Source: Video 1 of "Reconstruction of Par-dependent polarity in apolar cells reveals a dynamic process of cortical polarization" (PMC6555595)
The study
The authors use Drosophila S2 cells, a cultured line that is normally non-polar and does not adhere to its neighbours. S2 cells express the Par-complex proteins Par3, Par6 and aPKC, but these lie in the cytoplasm. The authors raise the level of individual components and image where the complex goes.

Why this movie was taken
It is part of the first three-dimensional look at the Par complex after Par3 overexpression. The caption describes one live S2 cell, 2 days after transfection with Act-Gal4>UAS-myc-Par3-mKate2 (strong Par3 overexpression), actin-promoter Par6-GFP and actin-promoter aPKC. Grey signal is Par6-GFP, the live marker for the complex; Par3-mKate2 is not shown. Single panel, 3D view built from confocal z-series (the methods give spinning-disk imaging at 1 µm z-steps). No scale bar; S2 cells are about 10 µm across. The printed clock runs from 00:00:00.000 to 00:00:03.858, but this may not be true elapsed time; the paper gives no frame interval.

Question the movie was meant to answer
How is Par6-GFP distributed over the cell in three dimensions, and does that distribution change over time?

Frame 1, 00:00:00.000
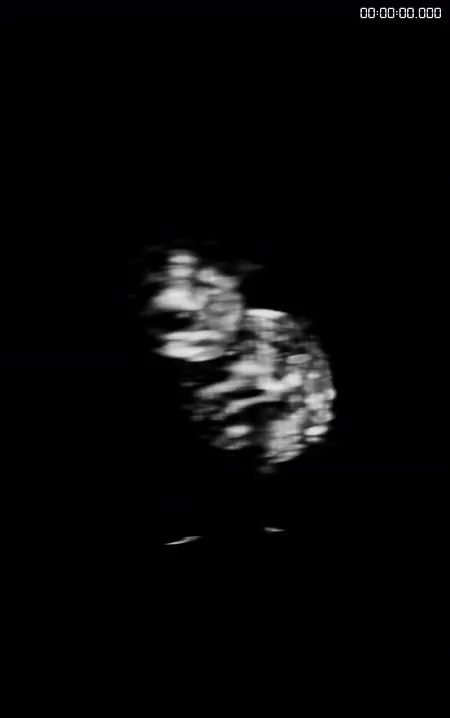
The Par complex in this S2 cell is gathered into many separate patches instead of filling the cytoplasm, as it does in untransfected S2 cells. Par6 is an adaptor that holds the kinase aPKC, and Par3 is the scaffold that can bring both to the membrane. From other work, Par3 self-associates through its N-terminal domain, binds membrane phospholipids and docks Par6-aPKC, while aPKC phosphorylation of Par3 can weaken that assembly. Raising Par3 should therefore favour clustering at the cortex, and the movie asks whether the clusters spread evenly, form one polar cap or stay as islands, and whether they move.

Here Par6-GFP forms dots, broader islands and branching bands separated by nearly empty gaps. Small patches trace the rounded outer edge of the larger lobe, which fits a cortical location, although one view cannot place every patch on the surface. A smaller lobe beside it carries larger patches, one of them ring-like with a dimmer centre; whether it is a bulge of the same cell or a neighbour is unclear. The flattened shape of many patches probably reflects coarse z-sampling. The dark gaps suggest that Par3 has captured much of the Par6, probably by clustering, but one frame says nothing yet about dynamics.

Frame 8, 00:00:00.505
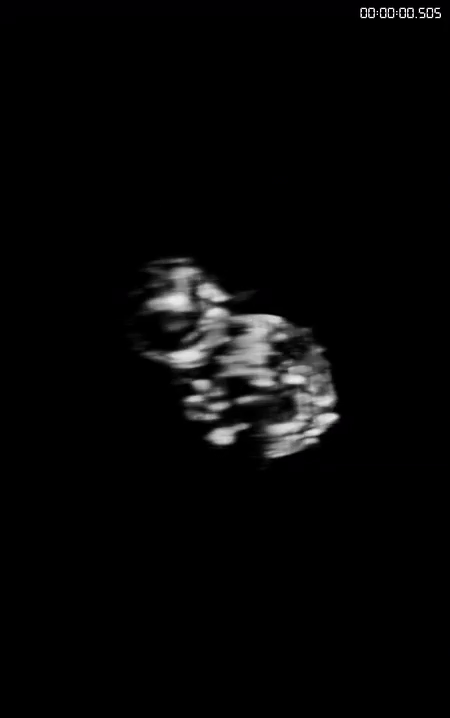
The Par complex stays in islands, but the islands change outline and position, which suggests the clusters are mobile, deformable assemblies and not fixed aggregates. On the larger lobe, the two-armed Par6-GFP band breaks up: its upper arm gives way to a group of short patches, then the lower arm shortens, while stacked patches nearby merge into a broader, uneven sheet. Probably Par3 contacts within and between clusters are breaking and re-forming as the underlying cortex moves.

The smaller lobe opens into a dark hollow bordered by patches, and its ring-like patch is no longer distinct. A hollow with a Par6-rich border supports a cortical location over a cytoplasmic one.

Islands on both lobes drift the same way, toward the larger lobe's flank opposite its dotted outer edge. That flank's share of the lobe's signal below the junction rises from about 14 to 25%, so Par6 is spreading over more of the lobe and not gathering into one polar cap. The dotted edge stays in place and patches keep the same stretch along the optical axis, so the viewing angle is probably held and the changes happen in the cell. Rolling of the cell could still carry islands past one another and mimic some splits and mergers, and the uncertain clock rules out giving a speed.

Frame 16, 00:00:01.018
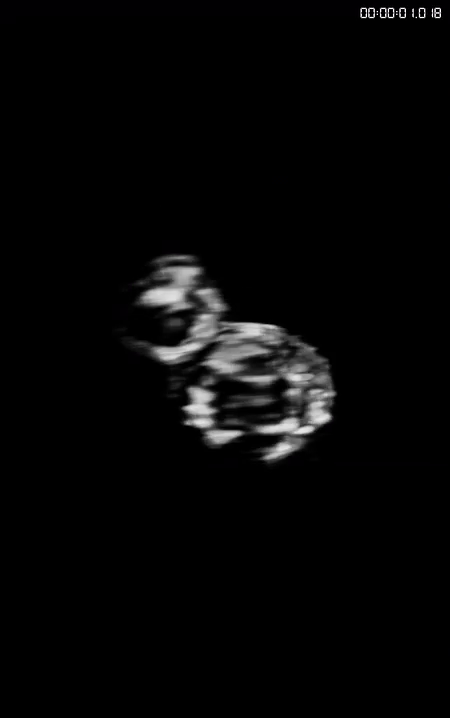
The Par complex now looks like a patchy shell around a Par6-poor interior. In the larger lobe, Par6-GFP islands line up around a dark centre. The small patches on the flank opposite the dotted edge, near the junction with the smaller lobe, consolidate into one column, and the broad sheet separates into a bright rim and a slanted inner band. The thin bars crossing the centre could lie on the near or far cortex, so they need not be cytoplasmic. This arrangement strengthens the case that overexpressed Par3 holds Par6 at the membrane in discrete islands, with no single cap.

The column's flank now holds about a third of the larger lobe's signal below the junction, up from a quarter, while the dotted edge opposite keeps its patches. Par6 is therefore spread more evenly around this lobe than at any earlier point. Several large patches persist through the change, which fits islands sliding and joining on the cortex, probably by new Par3-Par3 contacts. Rolling of the whole cell could also bring patches to this edge, and a projection cannot separate the two. A dark cleft now partly separates the lobes' Par6-rich borders, making two adjoining cells more plausible without excluding a bulge.

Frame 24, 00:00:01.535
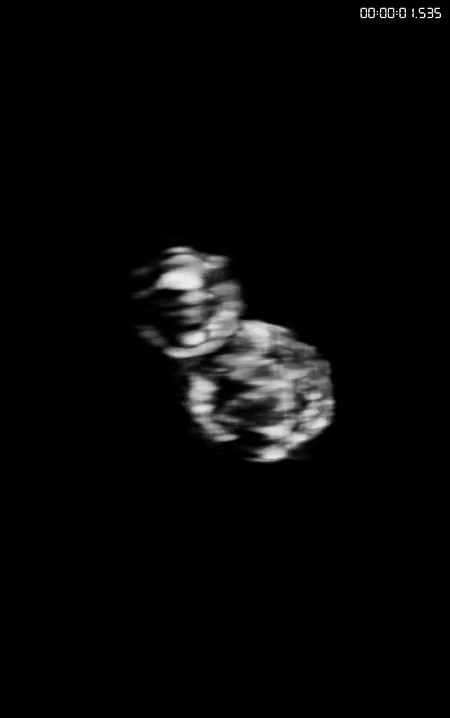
The Par complex keeps its patchy, shell-like arrangement, and its main Par6-GFP islands outlast this interval. The brightest patch on the smaller lobe and the column on the larger lobe's flank both persist, although the column now links with the patch below it into a curved band. Persistence fits Par3 self-association holding Par6 in large cortical assemblies, while small exchanges of molecules would go unseen here.

The bars across the larger lobe's centre drift away from the column while part of the inner band shifts toward them, so they crowd together as the outer contour barely moves. Opposed movements of this kind could be islands converging on one face of the cortex, or near and far faces sliding past each other as the cell rolls. The column's flank drops back to about a quarter of the lobe's signal below the junction. Late in the interval the smaller lobe shifts by roughly a tenth of the larger lobe's width and the larger lobe moves less, so the pair is physically moving.

Rung-like patches enter the smaller lobe's hollow, and a rounded patch separates from its lower border. That border still curves unbroken across the junction, favouring two apposed cortices over an open bulge, although overlap could mimic this.

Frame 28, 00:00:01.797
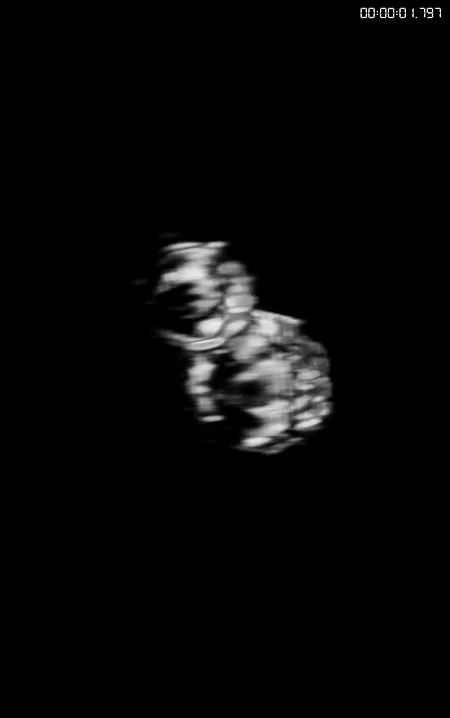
The Par complex still forms discrete islands around Par6-poor interiors, and several assemblies that looked continuous now resolve into separate ones. On the smaller lobe, the Par6-GFP border nearest the larger lobe opens into a stack of rounded patches and two adjacent ovals, with a thin arc persisting below them. The unbroken border described earlier was therefore partly overlap, or has since split, so it is weaker evidence for two apposed cortices than I suggested.

On the larger lobe, many small islands separate on the side away from the column, while broader patches line the dark centre. This range of sizes would fit Par3 clusters that grow or fuse to different extents on the membrane, though the movie does not show that process. The column straightens and shortens but keeps its end patch, and its flank now holds under a fifth of the lobe's signal below the junction. Both lobes keep shifting in the direction of the smaller lobe's far end while the dotted edge holds its place sideways, so cell movement contributes to the rearrangement. Par6 is not dispersing into the cytoplasm, but its balance is tipping away from the column's flank.

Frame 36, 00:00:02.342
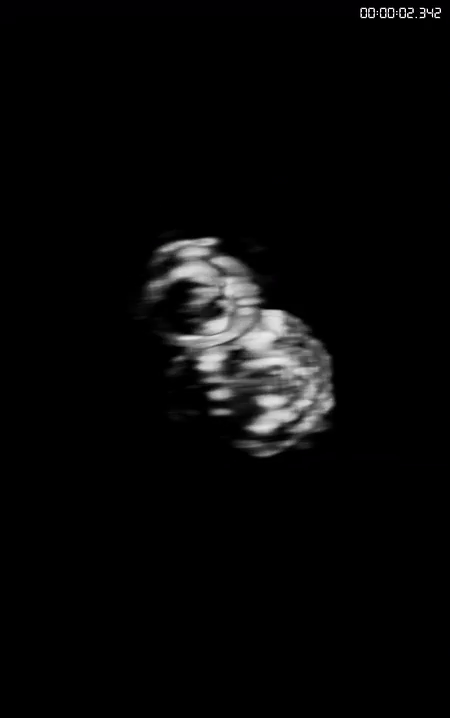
The Par complex still lines rounded, Par6-poor interiors, now most clearly in the smaller lobe. There the ovals and the thin arc below them come into line as one curved Par6-GFP band, which continues into the stacked patches and wraps around much of the dark hollow. A bowl-like layer of this kind is what cortical Par3 would produce by holding Par6 at the membrane; cytoplasmic clusters should also fill the middle. The band's curve along the junction restores some support for a separate cortex there, although the caption describes one cell and a constricted bulge could look similar.

On the larger lobe, the column splits into separate patches and shifts inward, while faint patches appear beyond it. The cortex on this flank therefore reaches further out than the column does now, and the column's islands have left the visible outline for a near or far face of the cell. Large islands persist through the shift, so the complex is being relocated and not disassembled. Either islands are sliding along the cortex toward the denser side, as Par patches do under actin-driven cortical flow in fly neuroblasts (PMC6524966), or the cell is rolling; no single cap has formed.

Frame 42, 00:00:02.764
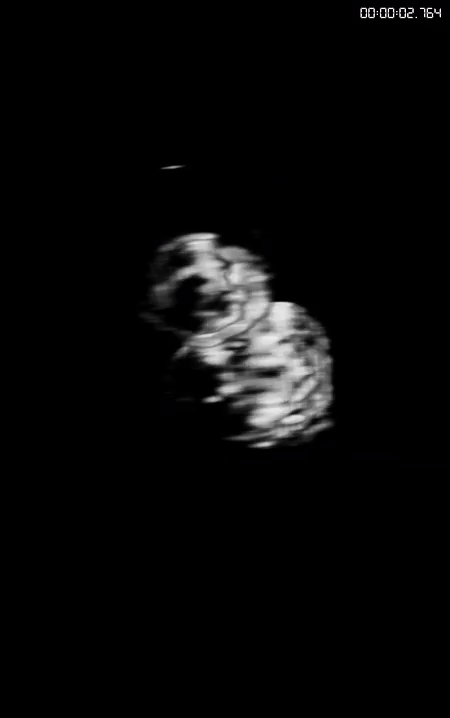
The Par complex still sits in discrete islands around Par6-poor interiors, and on the smaller lobe the islands now look closely packed, divided by narrow Par6-poor seams. Clusters can evidently lie side by side without blending into one even layer, probably because Par3 contacts within each cluster are stronger than those between neighbours. Along the junction, the curved Par6-GFP band resolves into two strands with a thin dark line between them. They could be two apposed cortices or adjacent islands on one folded cortex, so the one-cell question stays open. A faint arc now closes the outer side of the smaller lobe's hollow and runs back to the junction, so weak Par6 outlines a complete rounded profile there.

On the larger lobe, the patches of the former column move progressively inward and crowd against the central bars, while elongated islands separate on the opposite side. The flank they leave holds only about 8% of the lobe's signal below the junction, roughly half its earlier share, and keeps only faint specks. Par6 coverage is thus becoming more uneven as islands travel toward the dense side. Sliding along the cortex and rolling of the cell both remain possible, and the islands have not merged into a cap.

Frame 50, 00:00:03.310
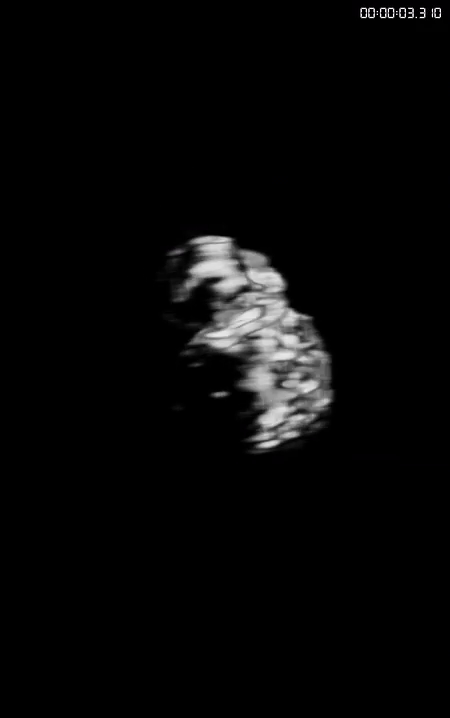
The Par complex now appears strongly uneven around the larger lobe, with Par6-GFP islands packed on one side and only isolated patches opposite. The central bars shorten and draw into the packed side, where they resolve into many rounded islands. The flank that carried the column falls to about 1% of the lobe's signal below the junction. A small patch at the tip of one bar is left alone in the dark region after a Par6-poor gap opens between them; it may be a fragment that detached or a separate island that had overlapped the bar.

The empty flank is not simply beyond detection, because it carried a bright column earlier. The column's islands could be followed inward by nearly a third of the lobe's width until they joined the dense side, while the dense edge stayed where it was. The asymmetry therefore developed as islands moved, either by sliding along the cortex or with a rolling cell. My repeated "no single cap" needs qualifying: Par6 has come to favour one broad side while staying broken into islands.

At the junction, the two strands resolve into several elongated islands separated by thin Par6-poor seams, which weakens their reading as two apposed cortices.

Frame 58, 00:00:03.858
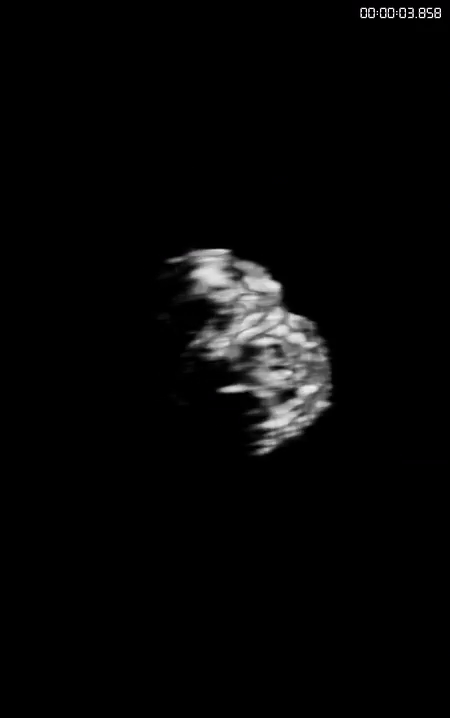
The Par complex ends the movie as it began, in discrete islands, but they now cover one side of the larger lobe far more densely than the other. New Par6-poor gaps open among the packed islands beside the junction, so that side is a mesh and not a continuous cap. The patch that stood alone becomes the tip of a tapering bar again, as signal fills the gap over the last images. Bridging between clusters or renewed overlap could both produce this.

The volume at 03.581 is displayed with a different intensity scaling that lifts weak signal, and faint Par6-GFP then traces much of the sparse flank's rim around a dark interior. That rim reaches as far out as the lobe did at the start. The lobe has therefore not shrunk: its sparse flank is still cell surface, carrying little Par complex and no large islands.

On the smaller lobe, the faint patches bordering the outer side of the hollow look weaker and its far end draws toward the junction, while the large islands beside it persist. Because the scaling varies between volumes, this is not secure evidence of Par6 loss. Overall, the movie supports a clustered, probably cortical Par complex that became concentrated on one broad side, through sliding islands, cell rolling or both.

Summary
In untransfected S2 cells the Par complex lies in the cytoplasm. From other work, Par3 self-associates, binds membrane lipids and docks Par6-aPKC (PMC9290619), so excess Par3 should gather the complex into clusters at the cortex. Par6-GFP fits this throughout: it forms discrete islands separated by Par6-poor gaps, already at 00:00:00.000. Up to 01.018 islands spread onto the larger lobe's sparser flank, whose share of that lobe's signal (measured below the junction) rises from about 14 to 33%, and they line a dark interior as a patchy cortical shell would. The trend then reverses. From 01.535 the islands on that flank move inward, and by 03.310 its share is about 1%, with islands packed on the opposite side. A differently scaled volume at 03.581 shows weak Par6-GFP still outlining much of the sparse flank's rim. The clock advances with every new image and patches keep a similar stretch along the optical axis, so the viewing angle is probably held and these are changes over time. Rolling of the cell could still explain part of them. Whether the lobes are one cell or two remains open.

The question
The movie answers the question partly. For distribution, Par6-GFP occupies separate, probably cortical islands of varied size around Par6-poor interiors (clearest at 01.018 and, for the smaller lobe, 02.342 and 02.764). At the end, islands crowd one broad side of the larger lobe and are sparse opposite (03.310, 03.858), as a mesh and not a smooth cap. No membrane marker is shown, so cortical position is inferred from the hollow shells and the faint rim at 03.581. For change over time, the distribution is dynamic: islands change outline, separate, crowd and travel, first spreading around the larger lobe and then leaving one flank. The movie cannot separate islands sliding on the cortex from a rolling cell, overlap in projection creates some apparent splits and mergers, and the uncertain clock rules out rates. It shows no clear dispersal into the cytoplasm.

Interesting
1. Closely packed islands stay divided by narrow Par6-poor seams (02.764, 03.858). Something may limit fusion, such as stronger Par3 contacts within clusters or cortical actin between them. I am moderately sure of the seams, since this paper's Video 3 also shows islands set side by side with gaps, and unsure of the cause. In its Latrunculin B movie (Video 6), islands become thicker, clumped bodies, so actin is a candidate. Super-resolution imaging with actin and membrane markers would test this.

2. The larger lobe ends with islands mainly on one broad side. This could be partial polarization by islands moving along the cortex, as in fly neuroblasts where actin-dependent flows gather Par patches into a cap (PMC6524966), or a patchy cell rolling. Loss of signal with depth alone is unlikely, because the emptied flank carried a bright column earlier. My confidence is moderate that the asymmetry is real and low on its cause. Isotropic light-sheet imaging with a membrane marker and fixed surface beads to report rolling, over many cells, would separate these.

3. Par6-rich islands lie along the junction between the lobes (02.342 to 03.858). Contact or membrane curvature might favour Par3 clustering, or two overlapping cortices might simply add brightness. My confidence is low. Membrane and nuclear markers would show whether there are one or two cells; comparing Par6 per membrane area at contacts and free surfaces would test enrichment.

